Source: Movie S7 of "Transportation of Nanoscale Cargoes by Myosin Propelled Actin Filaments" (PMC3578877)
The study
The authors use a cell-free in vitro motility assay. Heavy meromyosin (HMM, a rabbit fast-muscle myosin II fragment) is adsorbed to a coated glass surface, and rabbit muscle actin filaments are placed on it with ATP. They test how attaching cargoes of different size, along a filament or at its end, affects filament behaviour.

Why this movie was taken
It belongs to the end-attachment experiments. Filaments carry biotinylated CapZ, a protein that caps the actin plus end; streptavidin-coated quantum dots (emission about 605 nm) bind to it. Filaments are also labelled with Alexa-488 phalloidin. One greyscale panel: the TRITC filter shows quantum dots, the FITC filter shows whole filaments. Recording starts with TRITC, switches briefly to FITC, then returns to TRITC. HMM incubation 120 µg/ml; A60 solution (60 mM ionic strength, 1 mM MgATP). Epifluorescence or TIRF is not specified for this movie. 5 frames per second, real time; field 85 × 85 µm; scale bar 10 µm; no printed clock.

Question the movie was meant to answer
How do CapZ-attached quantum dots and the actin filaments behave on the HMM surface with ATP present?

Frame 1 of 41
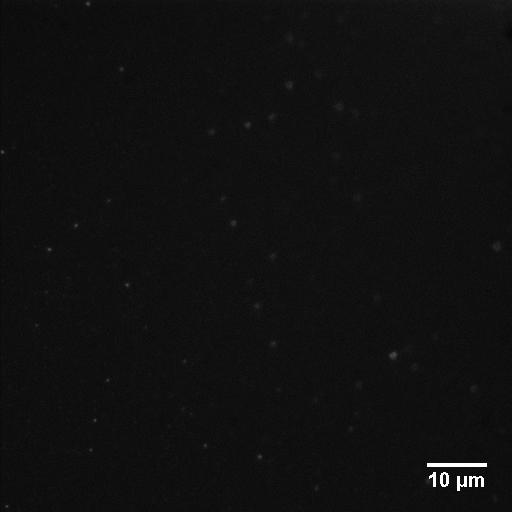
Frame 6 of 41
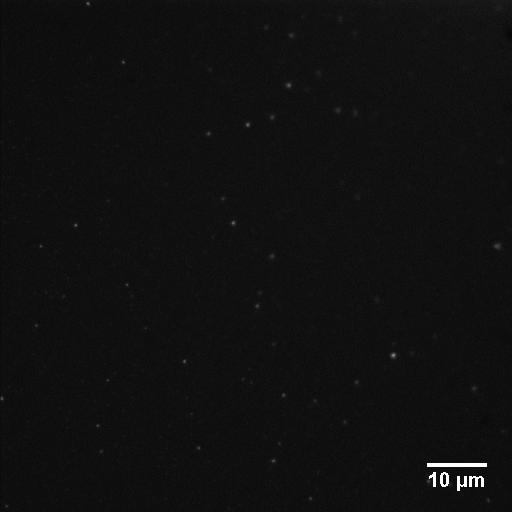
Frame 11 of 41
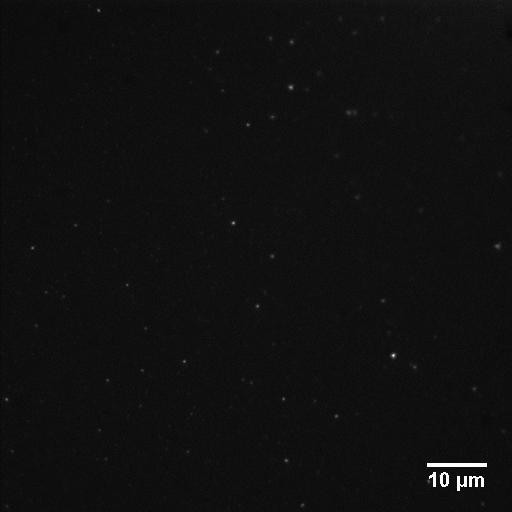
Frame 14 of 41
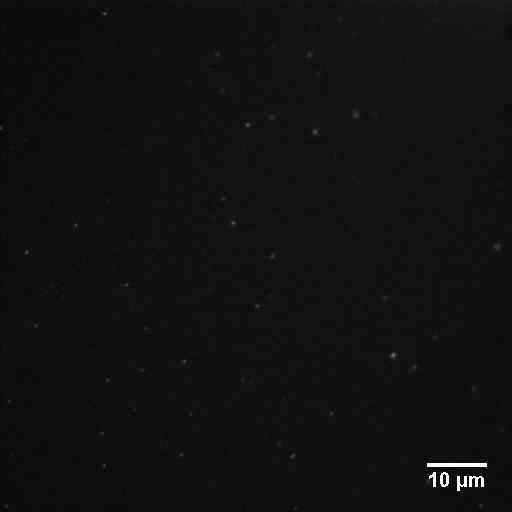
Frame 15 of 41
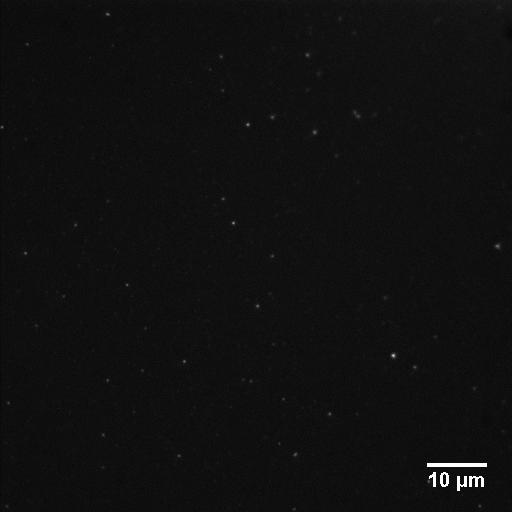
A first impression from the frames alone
Repeated creep, sudden leap and re-capture of one bright cargo. Seen: slow creep is followed by disappearance and reappearance about 8.5 µm away within one frame, then roughly 1 µm of creep, a second leap of about 3 µm, and fixation to the end. The second leap is not along the preceding creep, which argues against simple acceleration along one track. Established: leaps of this speed exceed steady gliding by this myosin. Inference: release, diffusion and re-adsorption; weak tethering to actin; or a pinned, bent filament springing free. The tiny motionless actin spot at the resting place leaves open a dot carrying a very short filament.

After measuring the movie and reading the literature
Two dots with tiny actin leap and re-land
In one movie, two glowing particles each vanish from one spot on a myosin-coated surface and reappear micrometres away in the next frame (three leaps in all), and both come to rest exactly on a tiny spot of actin, as if a filament too short to hold on had let go and been caught again.

What cannot be tested comes first. Actin was imaged only after all the leaps, no movie lacks ATP or actin, and no second CapZ movie is listed. The cause is therefore inferred, and the count is small: three leaps by two dots.

The assay lets myosin fragments on glass push short actin filaments, some carrying a quantum dot at one end. The first reader saw one dot creep, leap, creep and leap again. That is confirmed. It moves 8.4 µm between frames 12 and 13 and 3.1 µm between 21 and 22. The old site goes dark in the frame in which the new site first lights up. Neighbours keep their normal steps and fixed dots do not shift, so no frame is missing and the stage did not jump. A second dot does the same between frames 13 and 14, moving 3.4 µm.

Both dots come to rest within about one pixel of a tiny, still actin spot. Among 27 dots seen at their site in at least five of frames 2-12, none has actin within 2.5 pixels, and the brightest of the resident dots show no bleed-through. That contrast is weaker than it looks, because long residents were picked for staying put. Two faint late arrivals also lack actin, and one other dot plainly blinks in place, so two-object exchange must stay on the list.

The best account, about 65%, is a filament too short to be held continuously. The authors estimate some ten attached heads per µm, and CapZ filaments are short. Filament loss below a minimum number of heads is known, as is release with distant readsorption of membrane proteins. Against it, the paper reports no appreciable detachment at these ionic strengths for side-attached dots. Diffusion also fits the two 3-µm leaps but not the 8.4-µm one with actin attached. All three leaps point into one quadrant, so flow may have helped, but it was not measured and the worst defocus, frame 18, brought no leap.

A bare dot hopping passively (17%) and two objects exchanging (14%) remain possible. Spring-back fails on filament length; gliding fails on speed.

The paper does not describe the leaps in the text and figures opened, though it mentions detachment as a possibility. None was upheld in Movie S3, a weak control. This is a real, modest event: probably a new instance of known weak attachment, seen in two particles.

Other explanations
1. Bare quantum dot hopping passively: about 17%. For: faster diffusion makes leap 1 less improbable; the dots bind the surface non-specifically. Against: 2 of 2 leapers rest on actin. Needs no-actin and no-ATP movies, which do not exist here.

2. Two objects exchanging (one blinks or leaves, another lights or lands): about 14%, mainly leap 1. For: one clear same-place blinker (414,367), an unpaired bright loss, lower flux in frame 13, and the diffusion problem. Against: 3 same-transition exchanges, similar flux, no return to the old site.

3. Pinned bent filament springing free: about 2%. The actin at rest is an unresolved spot, far too short for 8.4 µm.

4. Fast gliding: under 1%; 16-42 µm/s versus about 2-3 µm/s at 60 mM (Fig 5A-B).

5. Dropped frame, splice or stage motion: about 1%; excluded by references and a gliding dot.

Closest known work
Nearest: PMC4995457 (passages opened). Below a minimum number of HMM, actin filaments diffuse away from the surface. Same: loss through too few heads. Left as new: following one labelled object through release and apparent re-landing, 3 times in 2 dots.

PMC4671060 (passages opened): proteins leave a lipid bilayer and readsorb micrometres away; it cites bulk-mediated flights at solid-liquid surfaces. Same kinetics, no motor or actin.

PMC3578877 (source, opened): proposes temporary detachment, does not track it. PMC3413815 (passages opened): cargo review, no such leap in passages read. PMC12617405 (abstract opening only): frequent detachment of arginylated actin; not opened.

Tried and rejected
Target tracker first seeded wrongly before frame 13, redone. First drift references had wrong coordinates, redone with 7 dots. My earlier claim that actin-free dots 'never move' is withdrawn: those dots were chosen for staying put. Rejected: bleed-through, missing frame, stage jump, spring-back, S3 candidates. Not established: focus change or flow as cause. Second dot's history before frame 10 is ambiguous and unused.

